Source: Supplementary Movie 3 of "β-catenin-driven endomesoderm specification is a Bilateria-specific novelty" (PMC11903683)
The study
The authors tagged the endogenous β-catenin of the sea anemone Nematostella vectensis with superfolder GFP (knock-in line) and film live embryos to ask what β-catenin signalling does in early germ layer specification and body axis patterning.

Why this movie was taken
It is the drug-treated counterpart of the films of untreated embryos, used to check that the signal follows β-catenin signalling. The embryo (example 1) was kept from 1 h after fertilisation in 5 µM alsterpaullone, a GSK3β inhibitor that upregulates the pathway. Green is sfGFP-β-catenin, which can be at cell contacts and, when the pathway is active, in nuclei; there is no separate nuclear or membrane marker. Single panel; one embryo embedded in agarose, parts of neighbours at the edges. Spinning disk confocal, 20x; each frame is a maximum projection of 25 planes over 120 µm. 102 frames, nominally every 5 min; stated total 32,422 s (about 9 h), starting in cleavage. No printed clock or scale bar.

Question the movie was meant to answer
Where in the embryo and in the cells is sfGFP-β-catenin seen over time under GSK3β inhibition, and how do the embryo's cells and shape change?

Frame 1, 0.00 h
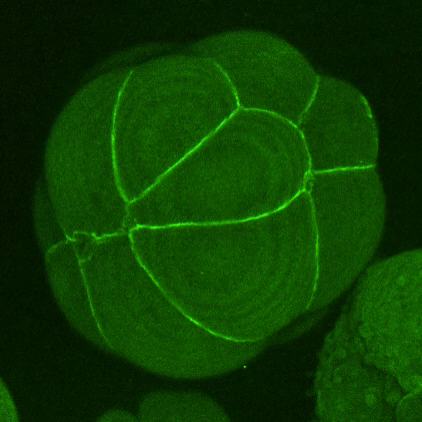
This is a cleaving Nematostella embryo, whose large yolky blastomeres divide quickly while maternal stores do most of the work. Its β-catenin has two jobs. At contacts it links cadherins to the actin cytoskeleton through α-catenin, and in nuclei it works with TCF to switch on target genes. Normally a destruction complex containing GSK3β phosphorylates free β-catenin and marks it for degradation, so nuclear levels rise only where signalling blocks that complex. Alsterpaullone inhibits GSK3β in every cell, which should stabilise the free pool regardless of position. The film tests whether sfGFP-β-catenin then enters nuclei, in which cells and when, and what happens to the embryo's form.

At present the adhesion pool dominates. About ten blastomeres are visible on this side, probably around the 16- to 32-cell stage, and β-catenin lines their shared borders while their free surfaces bulge outward with little signal. Where several cells meet, the borders become ruffled around small patches, probably membrane not yet fully sealed into contacts. The cytoplasm carries a faint diffuse signal, with no distinct nuclear accumulation in any cell. This does not show that the drug has yet to act: cells in or close to mitosis would hold no nuclear pool, and short cell cycles, slow build-up or nuclei lying deep in yolky cells could also contribute.

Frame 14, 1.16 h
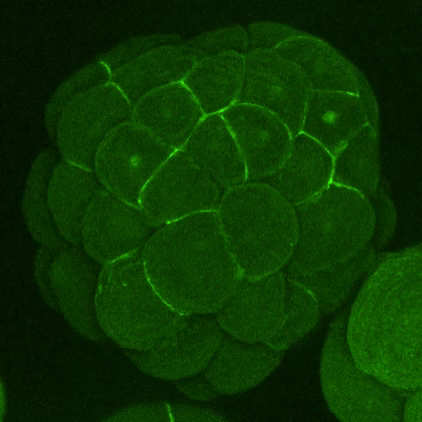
Β-catenin now enters nuclei, but only in pulses paced by the cleavage cycle. Cells first rounded up, lost much of their contact area and divided. Their daughters then flattened together again as β-catenin-lined borders spread, and from about 0.4 h distinct nuclear signal appeared in most of the clearly visible cells. That signal vanished before the next division, about 0.8 h after the first, probably because the nuclear envelope broke down and the protein dispersed into cytoplasm.

This second division is not synchronous: cells on one side of the embryo split first. Some of their daughters already have nuclear β-catenin, whereas cells elsewhere are still rounded with short contacts. Nuclear differences between cells at this moment therefore probably reflect cell-cycle phase at least as much as position. The broad entry fits GSK3β inhibition, but this film alone cannot show that untreated cells would lack it.

The blank nuclei at the start now look best explained by approaching mitosis, and the ruffled borders, which recurred before the second division, by membrane folding in tightly packed cells.

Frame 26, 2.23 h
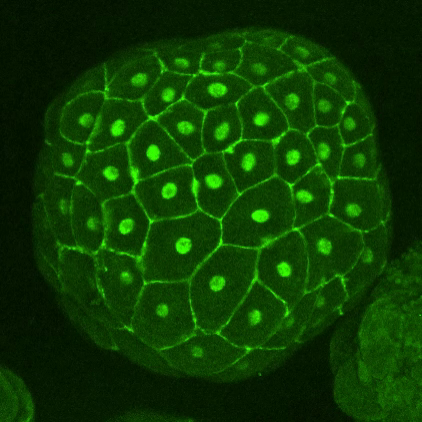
The embryo completes another cleavage cycle, and by its end β-catenin fills almost every nucleus in clear view. Nuclear signal first strengthened as the daughters flattened and their β-catenin-lined borders closed into a continuous polygonal sheet. It then faded, starting on the side that had divided first, and was gone while cells still kept broad contacts. Only afterwards did they round up and divide into smaller blastomeres, about 0.8 h after the previous division.

Loss before rounding, with the cytoplasm slightly brighter, supports dispersal at nuclear envelope breakdown over rapid degradation. Re-entry followed the same order: the large blastomeres on the late side refilled last, then caught up. The earlier differences between cells were therefore largely timing, and no β-catenin-free territory appears on this visible face, as expected if GSK3β inhibition stabilises β-catenin everywhere. Dimmer nuclei near the embryo's edge may simply lie deeper.

The smooth embryo became lumpy at division and smooth again afterwards, probably through cyclic changes in cortical tension and adhesion.

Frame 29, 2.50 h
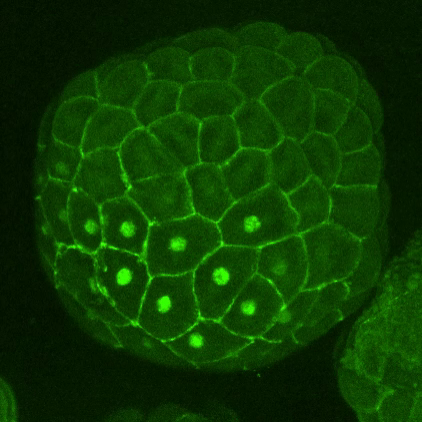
The embryo enters its next mitosis as a wave, and β-catenin leaves the nuclei along the same front. Nuclear signal disappears first in cells on the side that led earlier divisions. Within about 0.2 h the front reaches the large, late blastomeres, whose nuclei had still been filling. Individual nuclei empty abruptly, within a frame or two, and their cytoplasm turns brighter, further supporting release at nuclear envelope breakdown over degradation.

Behind the front, cells have begun to round, and their free surfaces bulge while β-catenin at many contacts dims. No new daughters are clear yet. Ahead of it, several late nuclei have become mottled, probably because condensing chromosomes exclude β-catenin.

A single snapshot would now suggest a restricted β-catenin territory, but these late cells are simply still in interphase or early mitosis. The repeated order suggests an inherited phase difference, perhaps with longer cycles in larger cells, rather than a fresh signal crossing the embryo.

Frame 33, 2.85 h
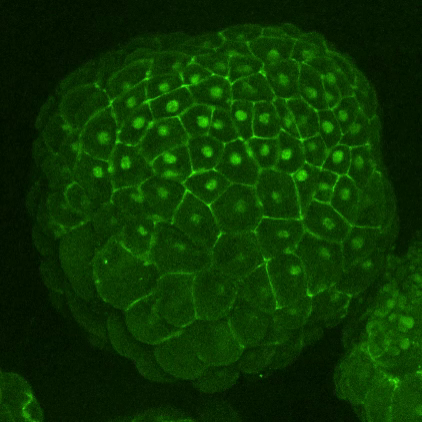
The embryo completes this cleavage as a wave, and β-catenin returns to nuclei in the order it left. The last late blastomeres empty by 2.68 h, so for a moment mitotic cells without nuclear signal coexist with new daughters on the leading side that are already refilling. By 2.85 h most daughters there have bright nuclei and flattened, β-catenin-lined contacts. Near the front, nuclei are small and dim, as expected if envelopes have just re-formed and import is beginning. Refilling within about 0.1–0.2 h probably reuses the dispersed pool that GSK3β inhibition spares, more than newly made protein.

The large late cells kept broad contacts after their nuclei emptied, then rounded, lost much border signal and mostly divided; one still shows no clear furrow. The embryo is therefore smooth where daughters have re-adhered and lumpy where division is late, so shape follows local cycle phase. The apparent β-catenin territory has reversed sides, confirming that the earlier one reflected timing.

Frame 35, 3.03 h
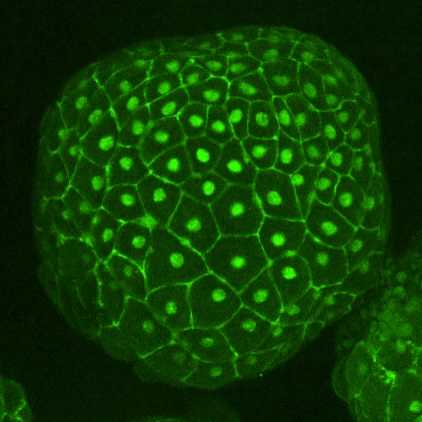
The late blastomeres' daughters re-enter interphase, and nuclear β-catenin spreads back over nearly the whole visible face. The dim nuclei near the former front brighten and enlarge by 2.94 h, and later-side nuclei catch up by 3.03 h. Cytoplasm around the filled nuclei darkens, further favouring import of the dispersed pool. The blastomere that lacked a furrow seems to have given way to smaller cells. Nuclei remain faint only on the late side and toward the margin, where delay and depth cannot be separated, so the latest β-catenin-poor territory was also transient.

Contacts close in the same sequence: late cells flatten against neighbours, lengthen their β-catenin-lined borders and lose their bulges, leaving the embryo smooth and slightly square. Cell-cycle-coupled cycles of contact and apical polarity are known in early *Nematostella* epithelia, so this is probably normal physiology persisting under the drug. Some leading nuclei are again broad and mottled, perhaps as chromosomes begin to condense; none has clearly emptied yet.

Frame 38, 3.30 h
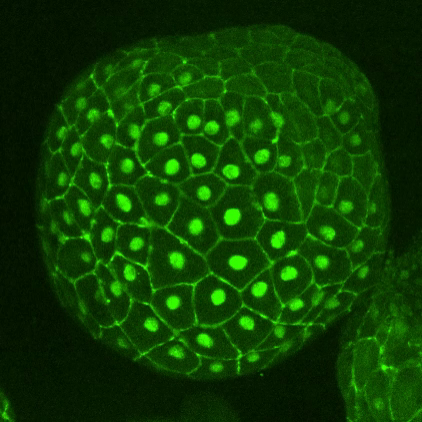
The embryo begins another mitotic wave while its later blastomeres are still in interphase. β-catenin stays in nuclei almost everywhere through 3.12 h, begins to fade at the extreme leading edge by 3.21 h, and by 3.30 h has left a broad band of leading cells. Their cytoplasm brightens, again consistent with nuclear envelope breakdown. These cells still tile in broad but dimmer contacts, with no clear daughters, so nuclear release once more precedes rounding.

Meanwhile the large late nuclei keep swelling and brightening, suggesting continued import into growing nuclei. Nuclei on the late side that were faint at 3.03 h are now distinct, so much of their deficit was delay rather than depth.

The leading cells last emptied roughly 0.9 h ago, against about 0.8 h for the cycle before. The cycle may therefore be starting to lengthen, although the difference is only about one imaging interval. Several mottled leading nuclei took 0.1–0.2 h to empty and one still holds signal, so mottling may partly reflect interphase chromatin as well as condensing chromosomes.

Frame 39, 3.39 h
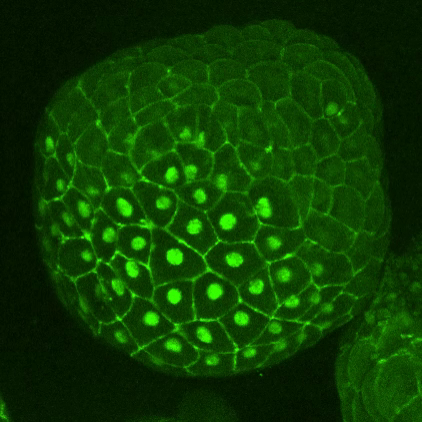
The mitotic wave sweeps two to three cell rows further toward the late blastomeres, and β-catenin leaves nuclei in step with it. Most cells that held signal just ahead of the 3.30 h front are now empty, with brighter cytoplasm. Cells at the new front are caught midway: their nuclei are dim, ragged and often pressed toward a cell border, and one large nucleus has become lobed. Crumpling as the envelope breaks down, with centrosomes and microtubules pulling on the nucleus, would probably explain this, though neither is labelled.

Ahead of the front, several late nuclei are still bright but have turned granular. Some that were mottled at 3.30 h have since emptied, so mottling again looks largely like chromosome condensation.

Behind it, leading cells now bulge as they round, but no daughters are clear. One cell there still has bright nuclear β-catenin, suggesting that each cell follows its own clock and the front is only an average.

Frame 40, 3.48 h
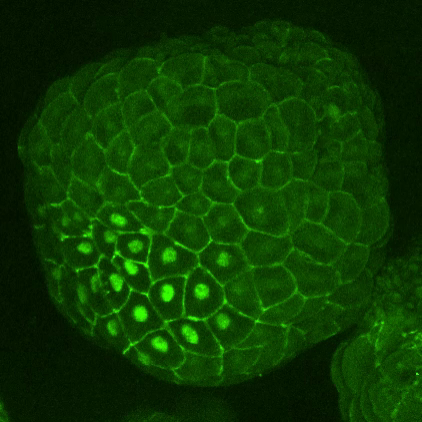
The mitotic wave enters the large late blastomeres, leaving nuclear β-catenin in only a shrinking patch on the late side. Several nuclei that were bright and compact at 3.39 h have emptied within this 0.09 h, including the lobed one. Their cytoplasm is lighter while their contacts remain broad, so release again precedes rounding. Some emptied cells keep a faint central haze or spot. This is probably yolk-poor cytoplasm around the forming spindle, although β-catenin also associates with centrosomes in other animals.

Within the patch, several nuclei turn dimmer and more granular, especially next to the front, as expected of cells about to enter mitosis. The exceptional leading cell has now largely lost its signal, so it was delayed rather than exempt.

At the far leading margin, small crowded outlines suggest the first daughters, without clear nuclear refilling yet. Just behind the front, cells bulge and that flank of the embryo widens, probably as rounding loosens the cell sheet.

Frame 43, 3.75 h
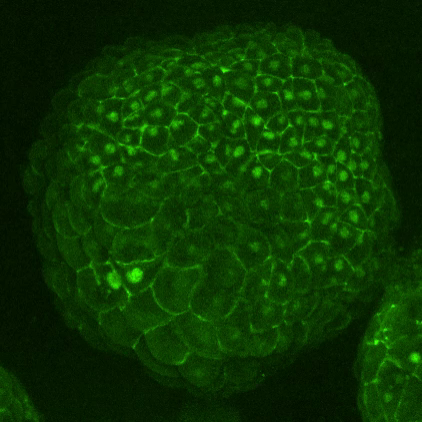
The embryo runs this mitotic wave almost to completion, and the β-catenin-rich side reverses again. Most of the remaining late blastomeres release β-catenin between 3.48 and 3.66 h. They keep broad contacts at first, then bulge and lose border signal by 3.75 h, most without clear daughters yet.

On the leading side, the first daughters show small, dim nuclei at 3.57 h. Refilling spreads inward, so by 3.75 h about half the visible face is tiled by smaller cells with compact, β-catenin-filled nuclei and sharpened contacts. Leading cells stayed without nuclear signal for about 0.3–0.4 h. Between the two zones, dim or absent nuclei and irregular borders fit ongoing division and early import.

Two adjacent late cells remain bright throughout, although neighbours that were equally bright emptied 0.1–0.2 h earlier. They are probably in prolonged interphase, perhaps as slow sisters, although a checkpoint delay is possible. Their isolated signal therefore should not be read as a specified territory unless it outlasts this cycle.

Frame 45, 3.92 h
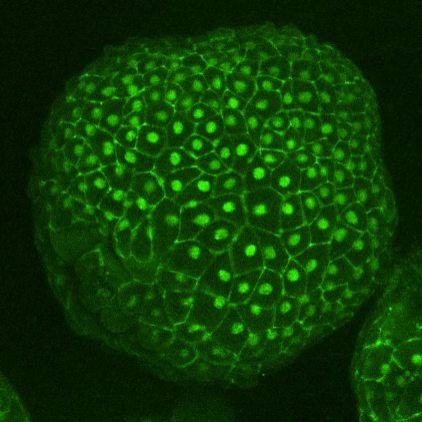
The late blastomeres finish dividing, and β-catenin returns to nuclei across nearly the whole visible face. By 3.83 h import has advanced well into the late half, where several refilling nuclei are double-lobed or irregular. By 3.92 h they are mostly rounded and bright. Separate chromosome-containing vesicles (karyomeres) fusing into one nucleus, as in other rapidly cleaving embryos, could explain this.

The two delayed late cells lose their nuclear signal by 3.83 h, so they too enter the cycle and their β-catenin was not a specified territory. Their area and a few neighbours now form the only substantial patch without clear nuclear signal. Its pale cytoplasm and weak contacts fit mitosis or very early interphase, though curvature may hide some nuclei.

Elsewhere, daughters flatten into smaller polygons with continuous β-catenin-lined contacts, smoothing the embryo again. The brightest nuclei now lie in the recently divided, larger cells, perhaps because each draws on more cytoplasm; several leading nuclei look broader and paler, possibly as they enlarge.

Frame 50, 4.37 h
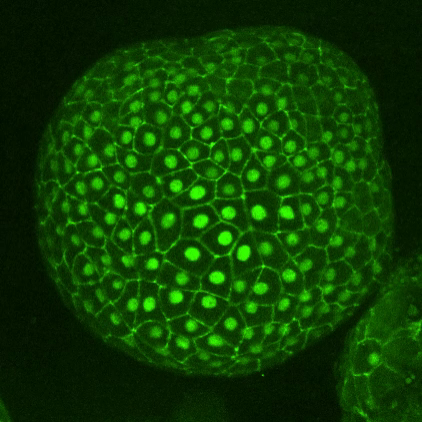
The late blastomeres finish re-entering interphase, so by 4.19 h β-catenin fills nuclei across almost the whole visible face, including the former blank patch. There, faint, irregular nuclei at 4.01–4.10 h become compact and bright as borders straighten and bulges flatten, again fitting import into re-forming nuclei. That patch was therefore another timing effect.

The large central cells then stay in interphase while their nuclei swell. Some smaller neighbours remain persistently dimmer, so cell-cycle phase does not explain every difference; nuclear depth, cell volume or inherited β-catenin could contribute.

The next mitotic wave starts at about 4.28 h. By 4.37 h, β-catenin has left nuclei in scattered groups on the leading side, whose cells keep broad contacts. This is roughly 1.1 h after the previous release there, against 0.9 h before, so the cycle is lengthening. Filled nuclei persist among the empty ones, suggesting that local synchrony is loosening too.

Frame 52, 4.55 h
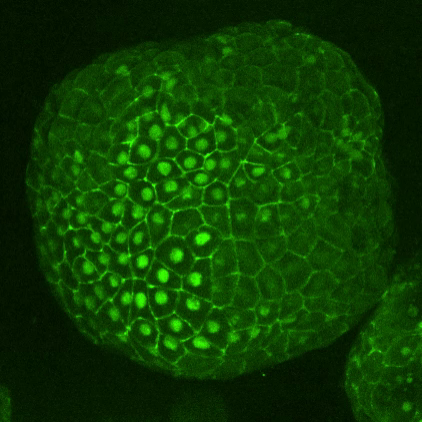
The mitotic wave sweeps through the leading half and into the large central blastomeres, leaving nuclear β-catenin mainly in one late patch. Several central nuclei that were bright and smooth at 4.37 h become mottled or patchy by 4.46 h, and most of these are empty or ragged by 4.55 h. Their contacts stay broad, again fitting chromosome condensation followed by nuclear envelope breakdown.

Some of the brightest large cells empty before smaller, dimmer neighbours, and many small late-side cells remain filled. Large size therefore no longer predicts late division, weakening the earlier idea that larger cells simply have longer cycles; inherited phase seems more likely.

Leading cells now bulge, with weak border signal and no clear daughters. Isolated interphase cells among them look narrow and crowded, their nuclei bunched together, while the late patch shifts away from the front. Swelling apical surfaces of rounding neighbours are probably squeezing these cells. The wave thus persists across the embryo, although local synchrony remains loose.

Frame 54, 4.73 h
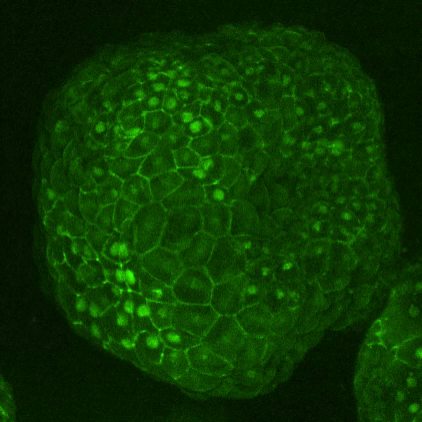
The mitotic wave crosses the central blastomeres while cells on the leading side already return to interphase. By 4.64 h most of the large central cells have lost nuclear β-catenin, splitting the filled region into two patches that shrink further by 4.73 h. One bright late nucleus collapses to a ragged remnant within 0.09 h, again fitting envelope breakdown. Leading daughters show faint nuclei at 4.64 h and many small, compact ones by 4.73 h, about 0.3–0.4 h after release there, so the mitotic gap has changed little.

The emptied central cells expose much broader surfaces, supporting swelling on mitotic entry. Neighbouring late interphase cells are drawn together until their nuclei nearly touch across shared borders; these are crowded neighbours, not new daughters.

Between mitotic cells and refilling daughters, the sheet seems to dip into a dark hollow with curved cell outlines. Cell-cycle-linked folding is known in *Nematostella* blastulae, so uneven tension could explain it; this is too early to call gastrulation.

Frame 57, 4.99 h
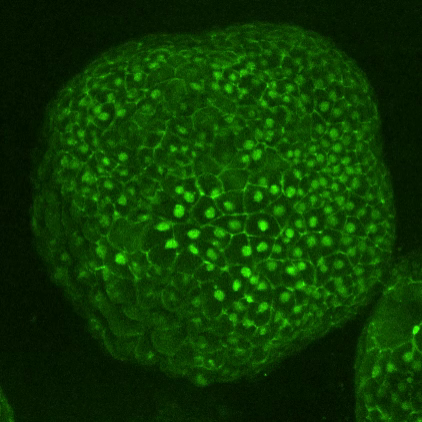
The central blastomeres complete division and re-enter interphase, and β-catenin refills their nuclei about 0.3 h after leaving them. Small, ragged nuclei appear among the broad central cells at 4.82 h, become bright but often elongated or lobed by 4.90 h, and are mostly rounded by 4.99 h. Their cytoplasm darkens as they fill, again fitting import into re-forming nuclei, possibly through karyomere fusion.

The two late patches now separate in time. Cells on one late flank already have many compact nuclei, while the other flank loses nearly all its bright ones and bulges with weak borders, as expected in mitosis. A few cells between refilled regions still lack clear nuclear signal, so synchrony remains loose.

The dark hollow has flattened into a continuous sheet of polygonal cells as its cells returned to interphase. It was therefore a transient fold, supporting uneven cell-cycle-linked tension over gastrulation; a shallow indentation remains along one margin.

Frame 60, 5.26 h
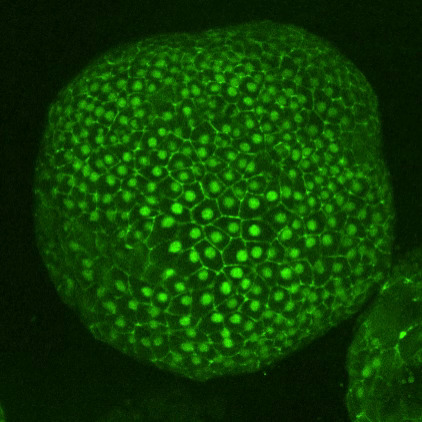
The embryo completes this cleavage cycle, and β-catenin fills nuclei across almost the whole visible face. The last late flank, mitotic at 4.99 h, regains faint nuclei at 5.08 h and clear, compact ones by 5.17–5.26 h, while its cells flatten, seal their β-catenin-lined borders and lose their bulges. The former hollow is now an ordinary polygonal sheet, and the embryo's outline smooths, further supporting cycle-linked folding.

A small patch beside the late flank still lacks clear nuclei. One bright cell there emptied only by 5.08 h, so the patch is probably finishing a delayed division rather than resisting the drug.

Central nuclei become rounder and larger while their positions barely change, as expected in interphase. They remain brightest, so differences in level or depth persist within near-universal nuclear entry. At the opposite margin, several cells have faded nuclei but intact contacts, possibly the start of the next wave about 1 h after the last; curvature makes this uncertain.

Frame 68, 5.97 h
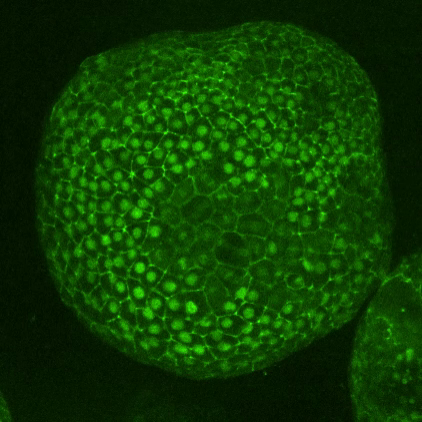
The embryo holds its longest shared interphase so far, then enters mitosis from a new place. The delayed patch beside the late flank refills by 5.53 h, confirming slow division there, and by 5.62 h β-catenin occupies almost every visible nucleus in a smooth, rounded sheet. The faded margin nuclei at 5.26 h therefore did not start an inward-spreading wave.

From 5.71–5.80 h β-catenin leaves single large cells near the centre, and by 5.89 h a central cluster and some marginal groups. By 5.97 h the central gap is far wider, surrounded by filled, more crowded cells. Emptied cells have lighter cytoplasm, broad surfaces and dimmer borders, again fitting nuclear envelope breakdown. They last emptied about 1.3 h earlier, against about 1.1 h for the cycle before, so the cycle is still lengthening, almost entirely through interphase if mitosis takes its usual 0.3 h.

Order now differs from early cleavage: these cells precede the former late flank but also many others. The resulting ring resembles a β-catenin pattern, but only a gap that persists after division would support one.

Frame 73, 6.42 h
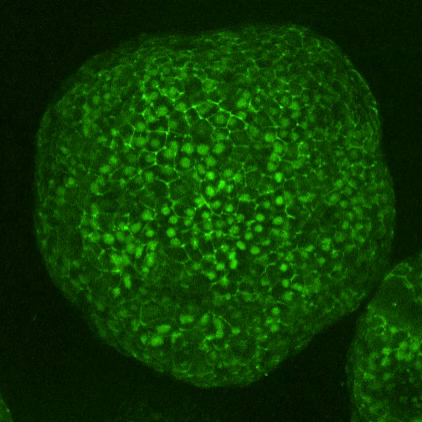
The central blastomeres finish mitosis and take β-catenin back into their nuclei, so the gap was a cell-cycle effect and the ring around it was not a lasting pattern. Their contacts fade by 6.15 h. Small, irregular nuclei appear at 6.24 h, and by 6.33–6.42 h compact, bright nuclei fill smaller cells with sharp borders. The gap in nuclear signal therefore lasted about 0.3 h, so the added cycle time again lies mainly in interphase.

Meanwhile, mitosis spreads outward into the surrounding ring, particularly on one flank, which empties by 6.24 h and remains a pale, weakly bordered band at 6.42 h. Interphase cells caught beside it form crowded clusters with elongated nuclei, probably squeezed by swelling mitotic neighbours.

On the opposite flank, many cells keep large, filled nuclei and strong contacts, but single emptied cells now appear among them. Neighbours are thus increasingly out of phase, as expected when cycles lengthen unequally around the transition to zygotic control, though this film does not report transcription.

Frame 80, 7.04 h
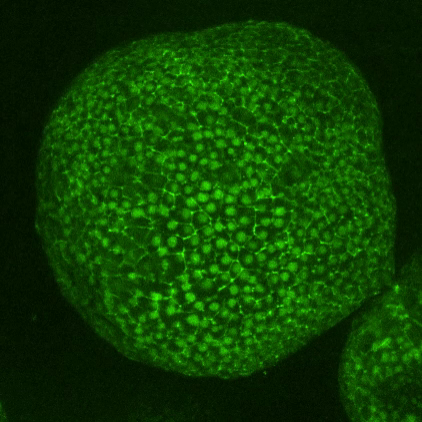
The embryo passes mitosis to the flank that was late at 6.42 h, while cells that divided earlier return to interphase or stay in it. The pale, weakly bordered band refills with compact nuclei and sharp contacts by 6.51–6.60 h, so its loss of nuclear β-catenin was transient too. Meanwhile the scattered emptied cells on the opposite flank are joined by neighbours, and by 6.78 h they form a broad zone with dim borders. Small nuclei spread through that zone by 6.96–7.04 h, leaving only a few cells without signal.

Central cells stay filled for at least 0.6 h as their nuclei become rounder and larger, again placing the lengthening in interphase. Beside them, the flank that held crowded, elongated nuclei at 6.42 h loses nuclear signal in patches from about 6.87 h. These cells are probably stragglers from the same round or early starters of the next; without lineage tracking the film cannot say. Mitosis is now a patchwork, and no β-catenin-free territory has persisted. Despite more, smaller cells, the sheet shows no inward folding that would indicate gastrulation.

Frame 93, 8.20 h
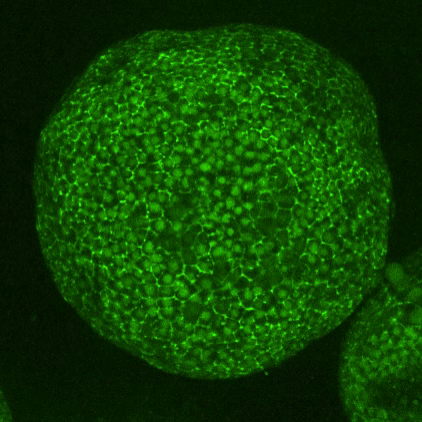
The embryo is becoming a finer-grained epithelium while its cells divide less often and less together. The emptied flank patches of 7.04 h refill, a small group beside the centre loses and regains nuclear β-catenin around 7.40 h, and by 7.67 h almost every visible nucleus is filled. Mitosis then starts again near the centre: a patch empties by 7.85 h and widens by 8.03 h. By 8.20 h small, compact nuclei reappear in its middle, with emptied cells still on either side. This region last emptied at about 5.9–6.0 h, so its cycle now takes roughly 2 h, still with a short mitotic gap; the extra time is interphase.

β-catenin at contacts now stands out more across the sheet, while many interphase nuclei look paler. Smaller cells pack in more junction, and maturing adhesion may hold more β-catenin, though nuclear dilution could contribute. Nuclear entry remains widespread under the drug, no lasting β-catenin-free territory has appeared, and the rounded sheet shows no gastrulation.

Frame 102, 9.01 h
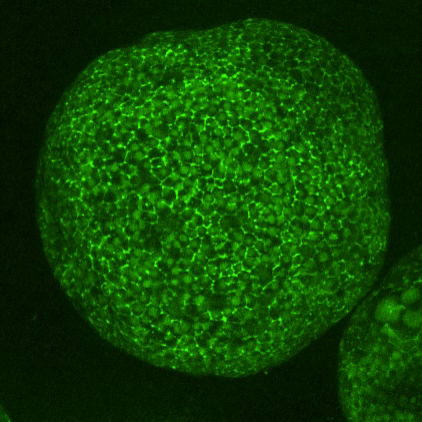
The embryo finishes this mitotic round as a scatter of small groups and settles into a finer epithelium with nuclear β-catenin still widespread. The centre's emptied patches shift outward as cells between them refill. Crowded, compact nuclei occupy the middle by 8.38 h, and most flanking gaps have filled by 8.74 h. Other small groups then empty, leaving only isolated pale cells or tiny clusters by 9.01 h, so no lasting β-catenin-free territory is evident on the clearly visible face.

Interphase nuclei now stand out less than the continuous, β-catenin-lined contacts. Junctional recruitment, smaller nuclei and a declining nuclear pool could each contribute; total signal alone cannot separate them. Nuclei are hardest to see on one curved flank, where depth prevents a firm reading.

Shallow dents along the margin deepen around 8.4–8.6 h and mostly relax by 9.01 h, again fitting uneven tension during patchy division. One indentation persists, but without visible inward cell movement it is not evidence of gastrulation.

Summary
Nematostella β-catenin works at cell contacts as an adhesion protein and in nuclei as a signal. Under GSK3β inhibition its free pool should escape degradation. At 0.00 h, about ten visible blastomeres carry β-catenin on contacts, with no distinct nuclear signal, probably because they are about to divide. By about 0.4 h it enters nuclei, and from then on its presence there follows the cell cycle. It leaves abruptly before cells round and divide, probably at nuclear envelope breakdown, and returns about 0.3–0.5 h later as daughters flatten and rebuild contacts.

Division is already staggered by 1.16 h and later crosses the embryo as clear waves, so apparent β-catenin territories form, reverse sides and vanish (3.92 h nearly refilled, 5.26 h almost fully filled). Cycles lengthen from about 0.8 h to 0.9 h, 1.1 h, 1.3–1.4 h and finally about 1.9 h, mainly through interphase, while synchrony breaks into patches. By 9.01 h the embryo is a fine epithelium with prominent contacts, paler nuclei and no visible gastrulation.

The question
The movie answers this clearly for the visible face, and partly overall. β-catenin lines contacts throughout, dimming as cells round, and enters interphase nuclei in almost every clearly visible cell from about 2.2 h (3.03, 5.26 h). Gaps are transient and match mitosis (3.92, 5.97 h). Nuclear entry remains widespread at 9.01 h, though fainter against the contacts. The embryo cycles between lumpy and smooth and becomes a rounded sheet of many small cells.

Companion films sharpen this. Untreated embryos also show lumpy–smooth cycles and interphase pulses of nuclear β-catenin, so those are normal. Their nuclear signal, however, is confined to one side and fades by about 3.8–4 h, and a patch of very strong surface β-catenin appears on the other side by about 6.7 h, where they begin to gastrulate. What the treatment changes is therefore where nuclear entry occurs and how long it persists; a second treated embryo agrees. Early cycles were slower here (0.8–0.9 h) than in untreated embryos (about 0.5 h), but the second treated embryo was intermediate, so the drug's role in tempo is unclear. The far side is unseen, curved margins are hard to read, and without a transcriptional readout the films cannot show that nuclear β-catenin is active.

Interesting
Mitosis repeatedly interrupts nuclear β-catenin. Target genes may therefore receive pulses whose duration grows as interphase lengthens. I am confident of the pulses, less of their meaning. Adding nuclear envelope and histone markers plus a live transcription reporter for a TCF target would test this; photoconverting β-catenin before mitosis would show whether the same protein returns.

Nuclei differ in brightness even during shared interphase: large central cells are brightest at 4.2–5.3 h. Cell volume, inherited β-catenin or a residual axial difference could explain this, but so could depth. Confidence is low to moderate. Measuring three-dimensional nuclear concentration against a uniform nuclear marker, in tracked lineages of known axis, would separate these.

From about 8.2 h, contacts gain prominence while nuclei pale. Junctions might sequester β-catenin and limit signalling despite the drug. The shift in appearance is fairly clear, its cause uncertain, since smaller cells pack more junction into view. Quantifying both pools in unprojected stacks, then reducing cadherin, would test sequestration.

